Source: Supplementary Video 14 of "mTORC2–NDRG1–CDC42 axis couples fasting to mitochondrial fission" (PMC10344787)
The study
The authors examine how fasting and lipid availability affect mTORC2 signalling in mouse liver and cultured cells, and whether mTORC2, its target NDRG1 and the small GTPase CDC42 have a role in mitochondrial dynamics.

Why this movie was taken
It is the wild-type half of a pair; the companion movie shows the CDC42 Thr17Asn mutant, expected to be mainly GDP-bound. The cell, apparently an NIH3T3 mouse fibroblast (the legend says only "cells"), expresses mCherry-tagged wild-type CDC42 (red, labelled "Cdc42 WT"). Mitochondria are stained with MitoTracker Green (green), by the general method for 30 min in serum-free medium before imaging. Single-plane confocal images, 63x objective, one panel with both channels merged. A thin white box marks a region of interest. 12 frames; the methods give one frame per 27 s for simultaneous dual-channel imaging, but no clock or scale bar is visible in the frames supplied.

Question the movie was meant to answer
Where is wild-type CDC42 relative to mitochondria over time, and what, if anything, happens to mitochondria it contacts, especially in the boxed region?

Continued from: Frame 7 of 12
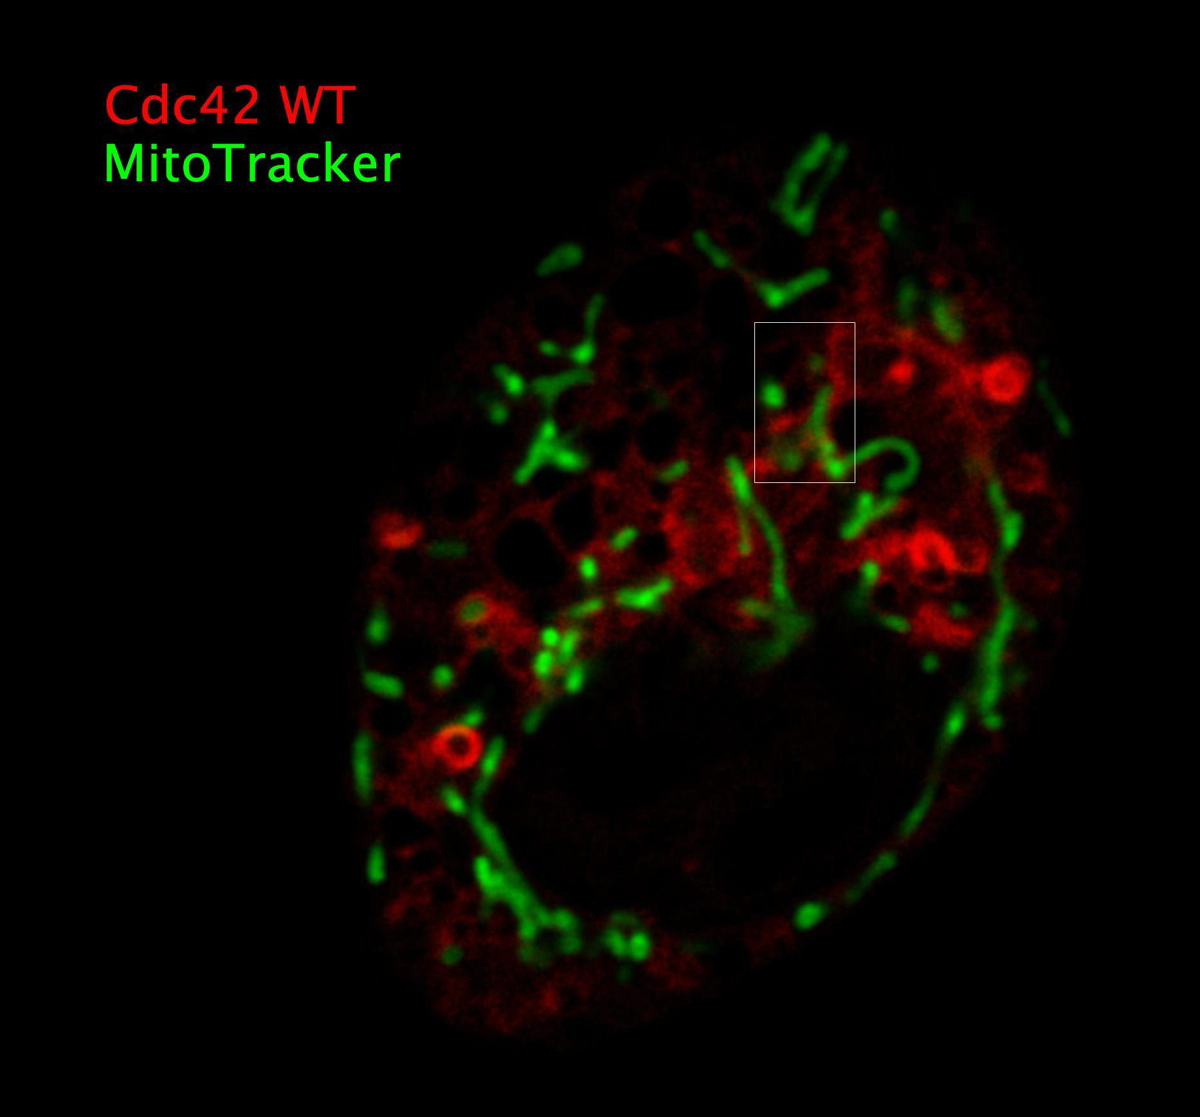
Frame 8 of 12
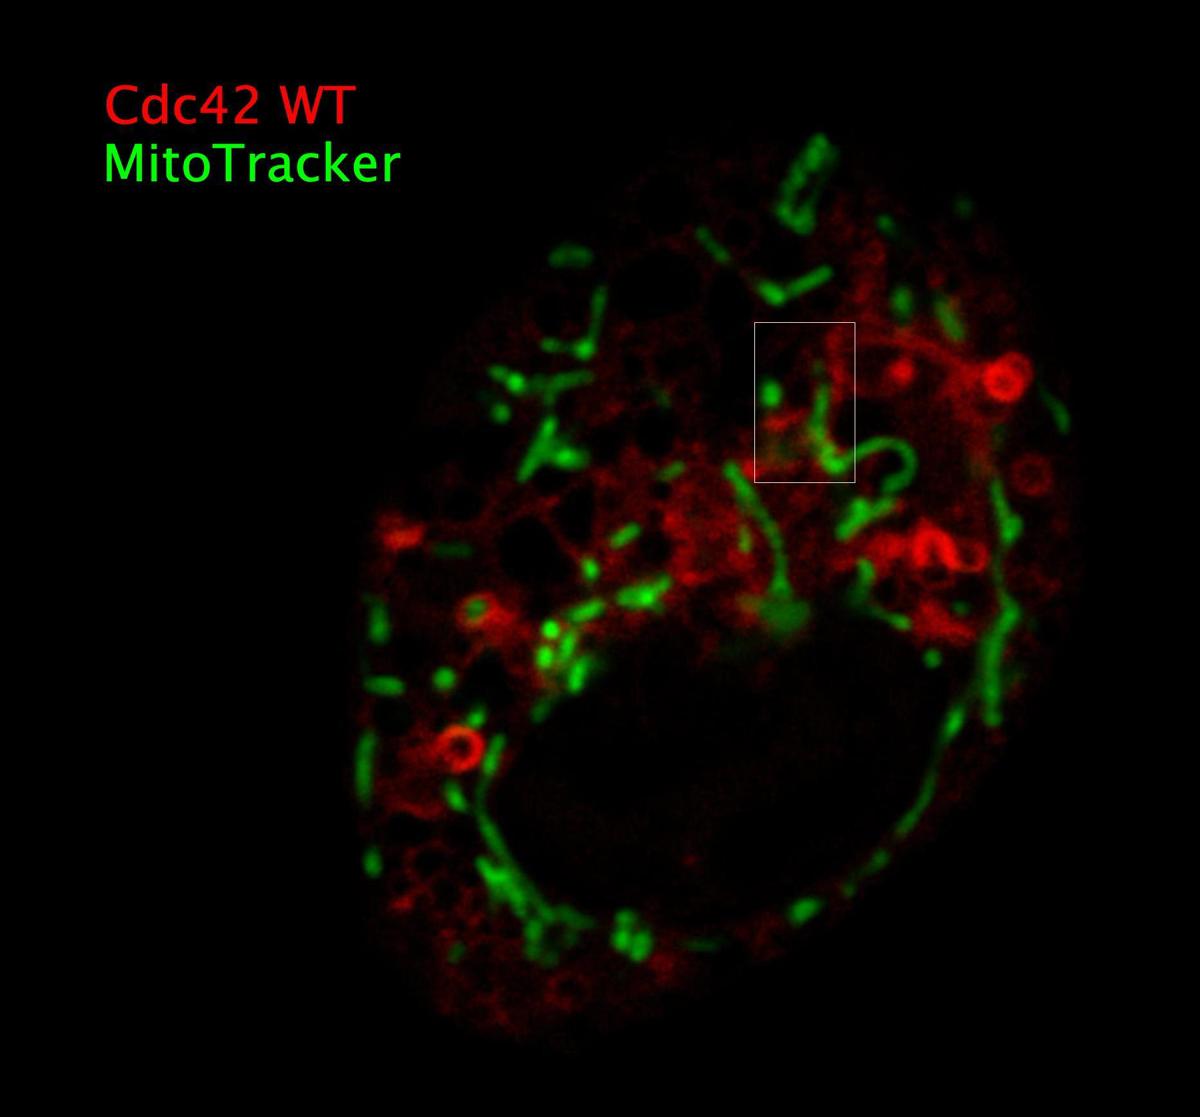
The deepest new thinning lies where CDC42 is weak: the limb of the bent mitochondrion in the upper cytoplasm has drawn out until only a thread, less than a tenth as bright as the pieces it joins, links a rod to a bent piece. Steady thinning over several frames fits constriction toward division, but stretching or tilt would look the same, and the thread is not cut. Above the nucleus, the hairpin mitochondrion has lost almost all of the join to its short limb, leaving a nearly isolated fragment. That gap lies in CDC42-rich cytoplasm, but the signal there is a broad mesh with no visible focus at the break.

In the box, the lower tubule has brightened where it looked fainter, so that was probably tilt. The upper bead now has a faint trail almost reaching the tubule, so the two may never have been cut apart.

The small CDC42 ring has opened into a horseshoe on the side away from the nucleus, and its intact side lies against the inner arm of the fork. That arm has a slender neck just below the contact, but stays continuous, while the outer stub is still nearly separate.

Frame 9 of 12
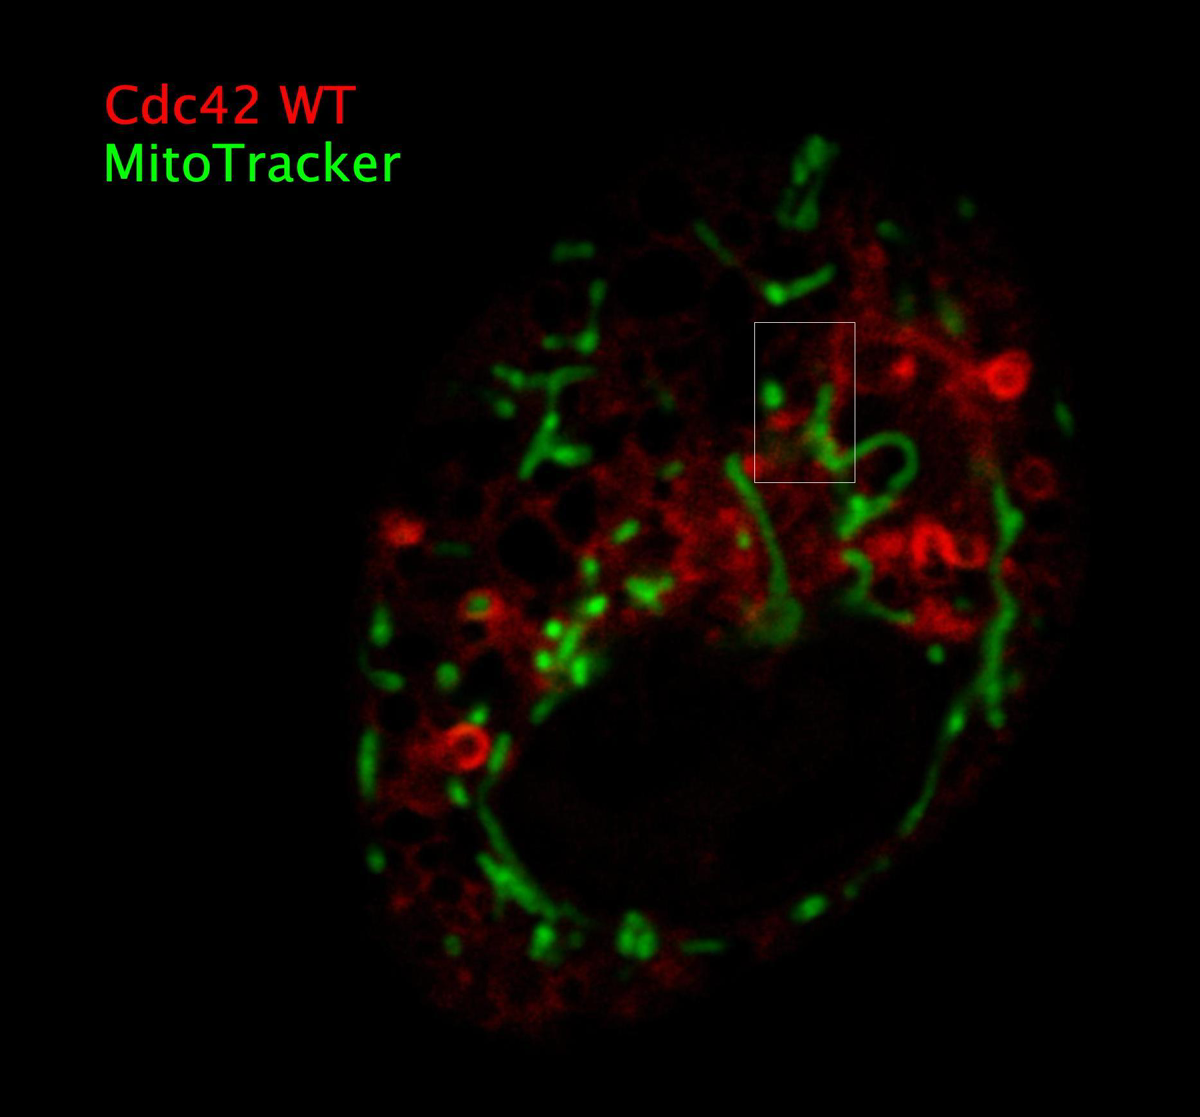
The inner arm of the fork beside the nucleus lies closest to a CDC42 vesicle, but its narrowing has barely advanced. The small CDC42 ring presses against its upper segment, and the slender neck below is only slightly fainter once general loss of dye is allowed for, though it has lengthened toward the contact while the segment above stays bright and thick. Early division fits, but pushing or tilt could also draw out such a neck. It is not visibly cut, and it lies below the ring, where CDC42 is weak, rather than under the contact itself.

In the box, the upper bead has faded almost to nothing and the tubule ends bluntly beside CDC42-rich membrane. No freed daughter moves off, so division there remains unproven; fading in place suits a bead leaving the plane.

Where CDC42 is sparse, the rod and bent piece in the upper cytoplasm are still linked by the faintest thread, and the rod itself is dimming. A bead stands out more clearly from the bundle beneath the nucleus but is still joined to it. The hairpin's detached-looking fragment is now shorter and rounder, consistent with a separated piece or one turning on end.

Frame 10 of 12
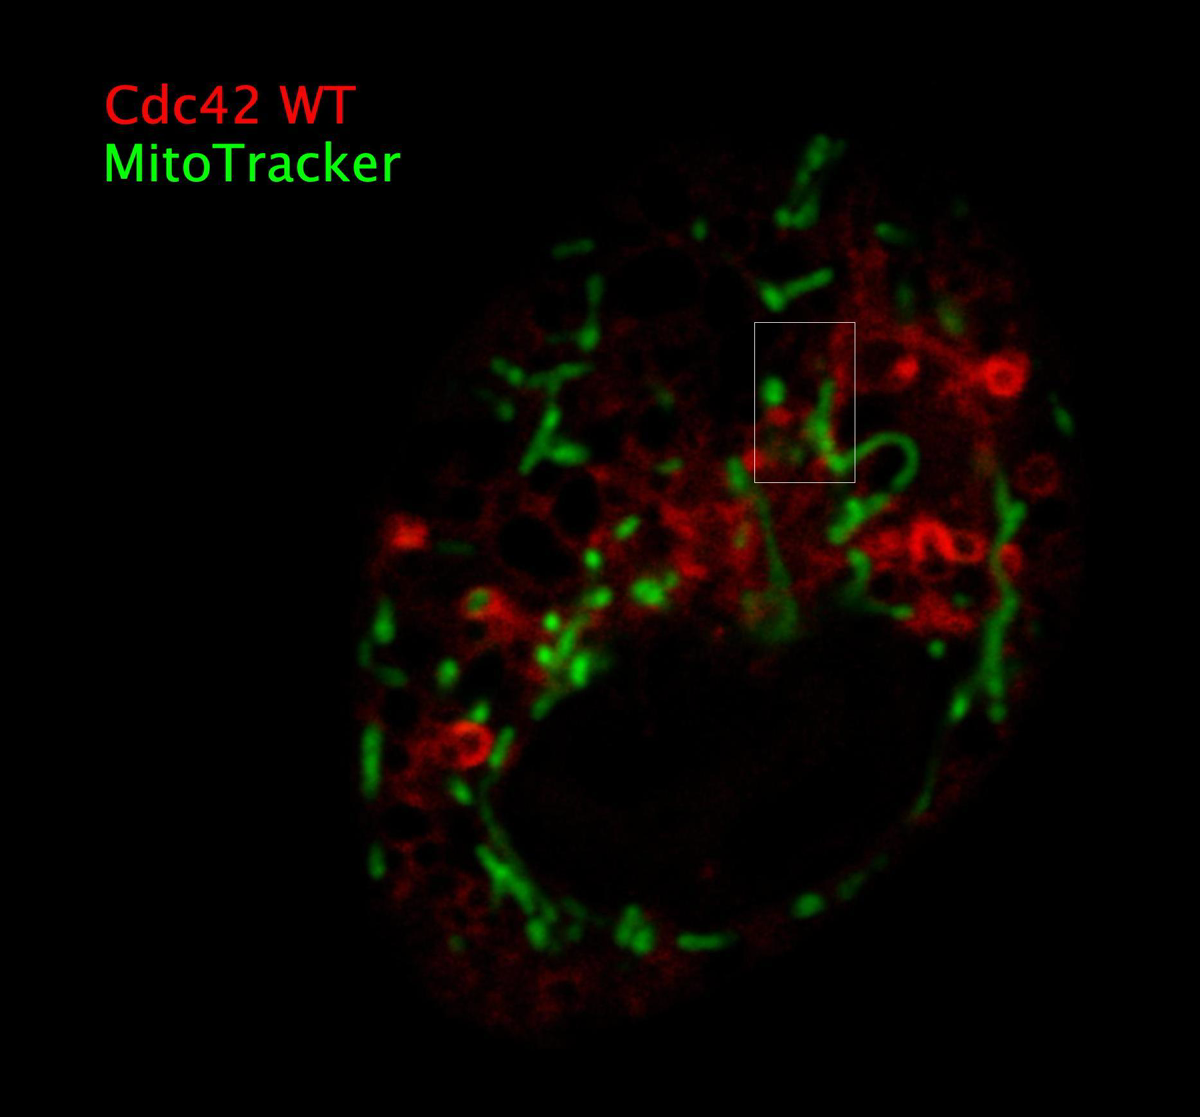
The hairpin's long limb, a straight mitochondrion running from just outside the box to the nucleus, is now a candidate for division near CDC42. Its short, thick tip sits against a CDC42 spot that was already touching it, and just below, where the tubule was continuous one interval ago, a neck has lost about 40% of its signal. The shaft has dimmed along its length too, so part of it may simply be leaving the plane; a persistent gap or separation of the tip would favour division.

The boxed tubule stays whole beside CDC42 membrane and still runs into the arc, but the arc's far limb has nearly parted from the piece below. Where CDC42 is sparse, the branched mitochondrion keeps its link to the rod above, while the rod beyond the bent mitochondrion's thread has dwindled to a spot, more like a tubule sinking out of the plane than a cut.

The long mitochondrion on the opposite side of the nucleus now has a CDC42 spot pressed against its waist, yet is joined there more strongly than when the waist first thinned. The fork's inner arm keeps its faint neck beneath the small ring, which has gained a second lumen or closed around a neighbouring compartment.

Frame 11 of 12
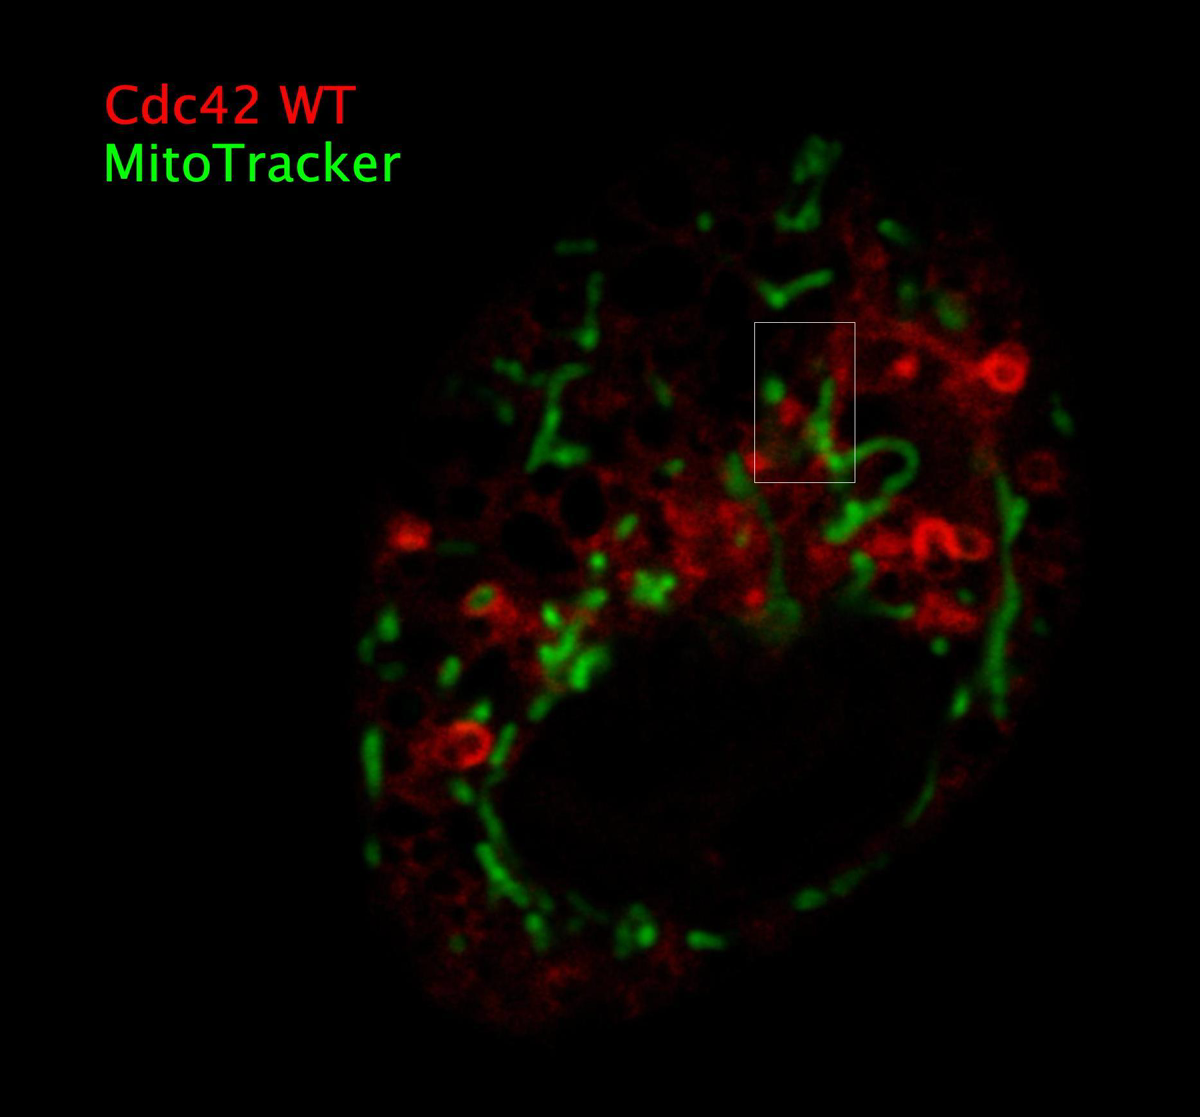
Several apparent constrictions fill again in this interval, so narrowing here is often reversible or reflects tilt rather than commitment to division. At the fork beside the nucleus, the shaft just below the inner arm's neck has brightened strongly, so that part has probably risen into the plane; the thinnest point, nearer the CDC42 ring, stays thin but uncut. The arc beyond the box again runs into the piece below. Where CDC42 is sparse, the branched mitochondrion is joined still more firmly to the rod above, a stable link rather than one under constriction.

CDC42 contacts can also be brief: the spot beside the long mitochondrion's waist has gone, leaving the tubule straighter and uncut. In the box, a CDC42 spot shifts around a separate mitochondrial bead without visibly dividing it, and the faint bead above the boxed tubule is brightening again.

The hairpin's long limb no longer shows a neck fainter than the shaft beyond it. Its tip is thicker and brighter beside the CDC42 spot, but both are dimming, so loss from the plane explains the last frame's neck better than division.

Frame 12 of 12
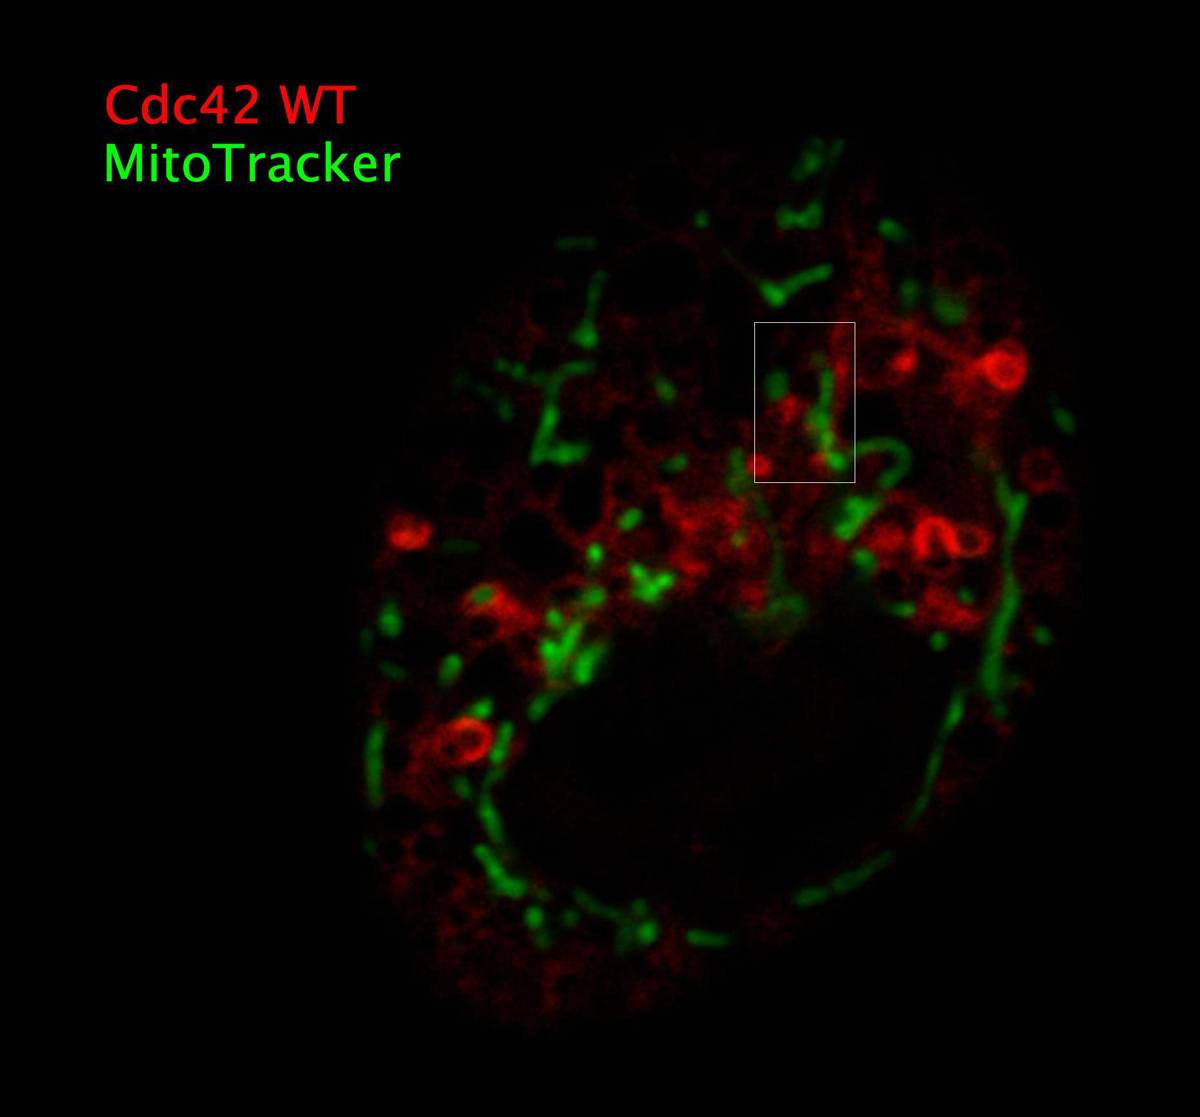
The boxed mitochondrion gives its clearest answer here: the bead above it has brightened and again meets the tip of the tubule, through a link about three-quarters as bright as the bead. The earlier gap is best read as one tubule dipping out of the plane, although division followed by re-fusion cannot be excluded. The tubule stays whole, slightly beaded, with CDC42 signal against its base and side.

Elsewhere the network still joins and parts piecemeal. The arc beyond the box has nearly parted again from the thick piece below, near CDC42-rich membrane, but no more deeply than before its last recovery. Where CDC42 is weak, a linked pair near the cell's upper edge has almost lost its join, the bundle beneath the nucleus has regained a thread to its neighbouring cluster, and two mitochondria beside the nucleus now form one thin tubule, by fusion or by entering the plane.

Across the movie, wild-type CDC42 holds lasting but pliable vesicles that often abut mitochondria. Contact sometimes coincides with narrowing, yet most contacted mitochondria persist and similar narrowing occurs elsewhere. One plane therefore shows association, without establishing that CDC42 drives division.

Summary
CDC42 cycles between membranes and cytosol, and when GTP-bound it directs actin and membrane traffic. Mitochondria fuse, divide and move nearby. Times assume 27 s per frame from zero. At 0 s mitochondria were mostly short rods and dots, with some longer tubules. Wild-type CDC42 formed a faint cytoplasmic mesh, bright patches and vesicle rims, and was largely absent from the nucleus. By 54 s a small bright CDC42 ring had appeared at the edge of a larger, dimming vesicle; it persisted to 297 s, opening into a horseshoe from 189 s and gaining a second lumen by 243 s. Around 81 s the boxed tubule's tip looked separate; the bead had almost faded at 216 s, then brightened and met the tubule again at 297 s. By 189 s a mitochondrion in CDC42-poor cytoplasm had thinned to a thread and a hairpin had all but lost its short limb. A fork beside the nucleus thinned by 162 s and partly refilled from 270 s. The total MitoTracker signal fell by nearly half, probably mostly by bleaching, so faint links were easily missed late on. Visible gaps opened and closed over five minutes, partly because tubules crossed the optical plane.

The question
Partly. CDC42 lies mainly on vesicles and membrane patches that abut mitochondria, rather than coating mitochondria. In the box, CDC42 membrane borders the tubule throughout, while smaller spots shift around a separate bead. The apparent tip separation (frames 4–8) coincides with this contact, but the bead rejoins the tip by frame 12, so lasting division is not shown. The cap beside the small ring is not visibly cut (frames 3–12). Narrowing near CDC42 (waist of the long mitochondrion, frame 5; arc, frames 10 and 12) recovers or is incomplete, and is matched by narrowing where CDC42 is weak (upper cytoplasm, frames 7–9). The one Thr17Asn cell in the companion movie also has CDC42 on vesicle rims beside mitochondria, so rim location alone does not report the active form. The movie shows association. It does not show that CDC42 causes division.

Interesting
A MitoTracker-positive body sits inside a CDC42-rimmed compartment, between the nucleus and the cell edge on the same side as the small ring (faint at first, clear from frame 7). It could be an engulfed mitochondrion, a mitochondrion-derived vesicle, or one organelle overlying another. I am fairly sure of the arrangement and unsure of its nature. Z-stacks with LC3 and LAMP1, or correlative electron microscopy, would test this.

The small CDC42 ring arose where the large vesicle's rim had grown denser one frame earlier, and the large vesicle faded beside it. Membrane may have been drawn or budded from that rim, or another vesicle may have moved in. The sequence is clear, the mechanism is a guess. Fluorescent dextran with faster volumetric imaging would distinguish these.

The hairpin's long limb ends at the nucleus in a broad, dim expansion, present from frame 2 and hollow-looking in frame 10. It could be local swelling, a sheet-like or ring-shaped mitochondrion, or a tubule turning out of plane. Confidence in a real shape change is low. Volumetric super-resolution with matrix and outer-membrane markers would test it, with a membrane-potential dye to check its function.

